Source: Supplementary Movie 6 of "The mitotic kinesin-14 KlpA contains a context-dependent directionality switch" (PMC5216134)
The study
The authors purify KlpA, a mitotic kinesin-14 from the fungus Aspergillus nidulans, and use TIRF microscopy to test how it behaves in different microtubule arrangements in vitro. There are no cells in the movie.

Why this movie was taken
It is one of the microtubule-sliding assays. A biotinylated track microtubule (red, TMR) is fixed to the coverslip through streptavidin. Full-length KlpA, which is unlabelled and so not visible, is bound to it, then cargo microtubules (green, Alexa 488) are added, unbundled ones are washed away, and motility buffer with 1 mM ATP is supplied. Both microtubules are polarity-marked: the bright segment is the plus end, the dim part runs to the minus end. Here cargo and track are aligned in parallel (same polarity). Single panel, red and green overlaid. One frame per second; printed clock (min:sec) runs from 00:00 to 02:35. Scale bar 5 µm.

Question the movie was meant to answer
With KlpA and ATP present, what, if anything, does the cargo microtubule do relative to the track microtubule when the two are parallel?

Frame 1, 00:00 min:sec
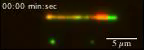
The system is a minimal crosslinked pair of microtubules, held together, in this design, by unlabelled KlpA. Kinesin-14s generally carry two microtubule-binding ends: paired motor heads at the C-terminus, which hydrolyse ATP, and an N-terminal tail that binds microtubules without stepping. One molecule can therefore grip one filament with its tail while its heads walk on the other. In other kinesin-14s, such as Ncd, this slides antiparallel microtubules apart. In a parallel pair, crosslinkers bound in opposite orientations should push against each other, so the forces may cancel and leave the pair locked, perhaps jittering by diffusion. Net sliding would imply an imbalance between the two orientations. The experiment tests which of these happens with KlpA and ATP.

At time zero the filaments lie bundled along a single axis of about 11–12 µm, and their bright plus-end segments point the same way, confirming parallel polarity. The cargo's plus end projects roughly 1.5 µm beyond the track's plus end, while mixed signal along the shaft indicates extensive overlap back toward the minus ends. Because the track is anchored by streptavidin, the length of that overhang will report cargo movement. A single frame cannot show whether KlpA is producing force yet.

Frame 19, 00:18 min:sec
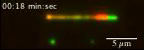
The parallel pair stays locked through these 18 seconds, with no detectable sliding in either direction. The cargo's plus end still projects about 1.5 µm past the track's, and the mottled pattern along the overlap keeps its register. Any net displacement is below roughly 0.2 µm, so the average speed is under about 10 nm/s. Sustained sliding at several tens of nanometres per second, as other kinesin-14s can produce in antiparallel pairs, would have changed the overhang visibly.

This fits KlpA molecules in opposite orientations pulling against one another, with their tails adding friction along the long overlap. The lack of visible back-and-forth jitter suggests a stiff connection, probably many crosslinkers sharing the load. Stillness alone does not prove balanced forces, though: inactive motors or a cargo stuck to the glass would look the same, and the unlabelled KlpA cannot be checked directly. A slower or delayed movement also remains possible.

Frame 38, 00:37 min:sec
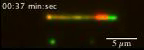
The parallel pair remains locked. The cargo's plus end still projects about 1.5 µm beyond the track's, and any difference at its tip is about 0.1 µm or less, too small to count as movement. With less than roughly 0.2 µm of displacement over 37 seconds, the average sliding speed is now limited to about 5 nm/s, which makes a short delay before steady sliding less likely as the reason for the earlier stillness.

The cargo also shows no slip-and-recover motion at any point in the interval. If KlpA is active, its opposed crosslinkers are probably balanced closely enough, or held by enough tail friction, that random attachment and detachment do not produce a visible step. Sticking to the glass or inactive motors would still look the same. The shaft's slight dimming is probably photobleaching, since an isolated fragment nearby fades too, and does not indicate lost overlap.

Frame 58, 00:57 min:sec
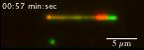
The parallel pair is still locked at 57 seconds. The cargo's plus end keeps its roughly 1.5 µm lead over the track's, and both ends of the bundle hold their positions throughout, with no slip that later recovers. Less than about 0.2 µm of displacement in nearly a minute limits average sliding to about 3–4 nm/s. Both filaments also keep their lengths, so end loss is not masking movement.

Drosophila Ncd likewise holds parallel microtubules statically while sliding antiparallel ones, so KlpA is probably in a similar force balance here. That balance would arise whichever way its heads walk, because reversing the walking direction reverses both opposing sets of forces. The stillness therefore says nothing about KlpA's directionality, and it still cannot exclude inactive motors or a cargo stuck to the glass. The shaft and a faint separate fragment keep dimming without moving, consistent with bleaching.

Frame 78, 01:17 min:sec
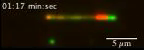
The parallel pair stays locked through 1:17, with no sustained sliding or slip-and-recover motion. The cargo's plus end still leads the track's by about 1.5 µm. Its tip appears at most about 0.1 µm further back, but the separate fragment shifts by a similar amount, so this is probably slight drift. Keeping the limit at 0.2 µm over 77 seconds, average sliding is below about 3 nm/s.

The cargo also neither detaches nor swings away, so the link holds along the pair, as expected if many KlpA molecules share the load and replace one another as they unbind. The projecting plus end stays straight, but this does not rule out sticking to the glass: microtubules are stiff enough that so short an overhang would hardly bend even if free. The study's antiparallel recording supplies the control. There, KlpA slides a cargo toward the track's minus end at about 300 nm/s, a rate that would have carried this cargo more than 20 µm by now. Wholesale motor inactivity is therefore an unlikely reason for the stillness, although activity in this chamber is not tested directly.

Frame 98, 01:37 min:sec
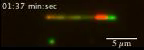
The parallel pair stays locked through 1:37, with the cargo's plus end still about 1.5 µm ahead of the track's and its tip in place. Keeping the 0.2 µm detection limit over 97 seconds, average sliding is below about 2 nm/s. The bright spot at the minus-end side of the bundle loses about a quarter to a third of its signal from both filaments, while the nearby shaft dims much less, so uniform bleaching alone does not explain it. That end stays put to within about 0.1 µm, which argues against shortening or sliding. A slight lift away from the glass or image compression could dim both labels there together.

The loading order makes the stillness more informative. KlpA was bound to the track before cargo was added, which could have left more molecules gripping the track by one particular end. If the motors are active, a strong, lasting bias of that kind should drive net sliding. Its absence suggests that the two orientations are nearly balanced, perhaps through rebinding, or that tail friction absorbs the difference. Inactive motors or cargo stuck to the glass remain possible.

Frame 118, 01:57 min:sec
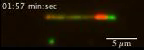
The parallel pair stays locked through 1:57. The cargo's plus end still leads the track's by about 1.5 µm, without slipping and recovering. Its tip now lies about 0.1 µm behind its starting place, but the separate fragment has shifted equally, so this is drift of the field and not sliding. Keeping the 0.2 µm limit over 117 seconds, average sliding is below about 1.7 nm/s. The shaft fades slightly but keeps its extent, so the overlap of roughly 10 µm that KlpA can crosslink is not shrinking.

If KlpA is active, this pair is acting as a static bundle: the motors would spend ATP on opposing pulls that hold the filaments in register. In a spindle, such behaviour could help hold parallel microtubules together within each half, while antiparallel overlaps at the midzone could still be slid. Genetic work in A. nidulans, where losing KlpA rescues mutants of the kinesin-5 BimC, suggests that KlpA opposes BimC's outward push. Linking that role to this stillness is inference, and inactive motors or glass-stuck cargo remain possible.

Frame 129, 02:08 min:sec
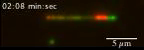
The parallel pair stays locked through 2:08. The cargo's plus end still leads the track's by about 1.5 µm. In the last few seconds its tip and the separate fragment both step back toward the plus-end side by about 0.1 µm, so the small setbacks earlier were mainly field drift and are not adding up to a slow slide toward the minus end. With the 0.2 µm limit over 128 seconds, average sliding is below about 1.6 nm/s. The cargo's tip and the separate fragment dim together over these seconds, while the track's bright segment dims only slightly. Because the unattached fragment shares the change, it is probably an imaging effect and not loss of cargo.

Fuel shortage is an unlikely reason for the stillness: 1 mM ATP should far exceed what the few motors on these filaments could use in two minutes. If KlpA is active, its heads are probably still cycling, with opposed pulls and tail friction preventing net movement. Inactive heads bound tightly, or cargo stuck to the glass, would look the same.

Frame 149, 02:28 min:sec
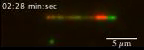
The parallel pair remains locked through 2:28. The cargo's plus end still leads the track's by about 1.5 µm, and the minus-end side of the bundle also stays in place. The cargo tip's brightness rises and falls over these 20 seconds without any measurable shift in position, so this is not slip and recovery. With the 0.2 µm limit over 148 seconds, average sliding is below about 1.4 nm/s.

For this pair, the answer is now clear: with KlpA and ATP supplied, the cargo shows no measurable net sliding along its parallel track. The likeliest mechanism is still opposed KlpA crosslinkers whose pulls cancel, with tail friction suppressing residual movement. Individual motors could still be stepping, because unlabelled KlpA can move within the overlap unseen. The same study's recording with labelled KlpA shows that this can happen: motors drift toward the minus end inside a parallel overlap whose cargo stays still. Together with the sliding antiparallel pair, this favours balanced, working motors over inactive heads. Neither recording tests whether this particular cargo is stuck to the glass.

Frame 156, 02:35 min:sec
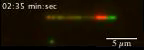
The parallel pair ends the movie still locked: over these last seven seconds the cargo's plus end keeps its roughly 1.5 µm lead over the track's, and the minus-end side of the bundle stays in place. The small brightness changes along the shaft come without any shift in position. With the 0.2 µm limit over the full 155 seconds, average sliding is below about 1.3 nm/s. That is a net movement of fewer than about 25 tubulin dimers, each 8 nm long.

If KlpA is active, its two crosslinking orientations have probably stayed balanced throughout, with rebinding and tail friction averaging out random differences between them. The cargo has also remained bundled to the end, so the lasting lock, whatever its cause, has not given way. The movie supports static bundling of this parallel pair, but it cannot by itself show that the motors were stepping or that the cargo was free of the glass.

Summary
This is a purified crosslinked pair: a glass-anchored track microtubule and a cargo microtubule, which by design are linked by unlabelled KlpA. Kinesin-14s generally grip one filament with a non-stepping tail while their ATP-driven heads walk on the other. In a parallel pair, molecules bound in opposite orientations should pull the cargo in opposite directions.

At 00:00 the two plus ends point the same way. The cargo's plus end leads the track's by about 1.5 µm, and the filaments appear to overlap along roughly 10 µm. At 00:37, 01:37, 02:08 and 02:35 that lead is the same to within about 0.2 µm. Over 155 seconds, net sliding therefore averages below about 1.3 nm/s. The cargo also shows no slip and recovery, detachment or shortening. Its tip stays within about 0.1 µm of its place relative to a separate fragment, and the speckle pattern along its shaft keeps its register equally well. General fading fits photobleaching, but the minus-end spot fades faster than the shaft, for a reason the movie does not show. If KlpA is active, balanced pulls plus tail friction probably hold the pair as a static bundle.

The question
With KlpA and ATP supplied, the cargo microtubule stays bundled with its parallel track and does not measurably slide in either direction. The movie answers what this cargo does clearly. The frames at 00:00 and 02:35 show the same plus-end lead, and those at 00:37, 01:37 and 02:08 show no excursion between them. Movement below about 0.2 µm would be missed.

The movie only partly answers why. Balanced forces from opposed KlpA molecules are likely. The study's antiparallel recording, where cargo slides at about 300 nm/s toward the track's minus end, makes inactive motors unlikely, but a cargo stuck to the glass would look the same. The stillness also says nothing about which way KlpA's heads walk. One pair cannot show how general the behaviour is, although the study's parallel pair with labelled KlpA is also static over 100 seconds.

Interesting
1. The cargo shows no resolvable diffusion along its track. Many KlpA crosslinks may create high friction, or the cargo may touch the glass. In the recording with labelled KlpA, motors drift toward the minus end inside a static parallel overlap, so stepping need not produce sliding. I am confident of the stillness, but not of its cause. Titrating KlpA, shortening the overlap or using tail-only protein would test friction; following a parallel and an antiparallel cargo in one chamber would test for sticking.

2. The two minus ends appear to coincide to within about 0.1 µm, while the cargo's plus end overhangs. The cargo therefore already covers the whole track, and sliding it back would not lengthen the overlap. Some other crosslinkers, such as Ase1, resist shortening of an overlap (PMC5992172), but this arrangement cannot test whether KlpA does. The alignment could be chance or the result of earlier movement. My confidence is low; pairs starting with partial overlap, filmed from the moment of ATP addition, would help.

3. The exposed cargo plus end does not visibly shorten. Plus-end depolymerising activity has been reported for the yeast kinesin-14 Kar3, though not consistently (PMC10281266). KlpA may lack this activity, but the microtubules were probably stabilised and KlpA may not reach the tip. My confidence is low; dynamic microtubules with and without labelled KlpA would test it.

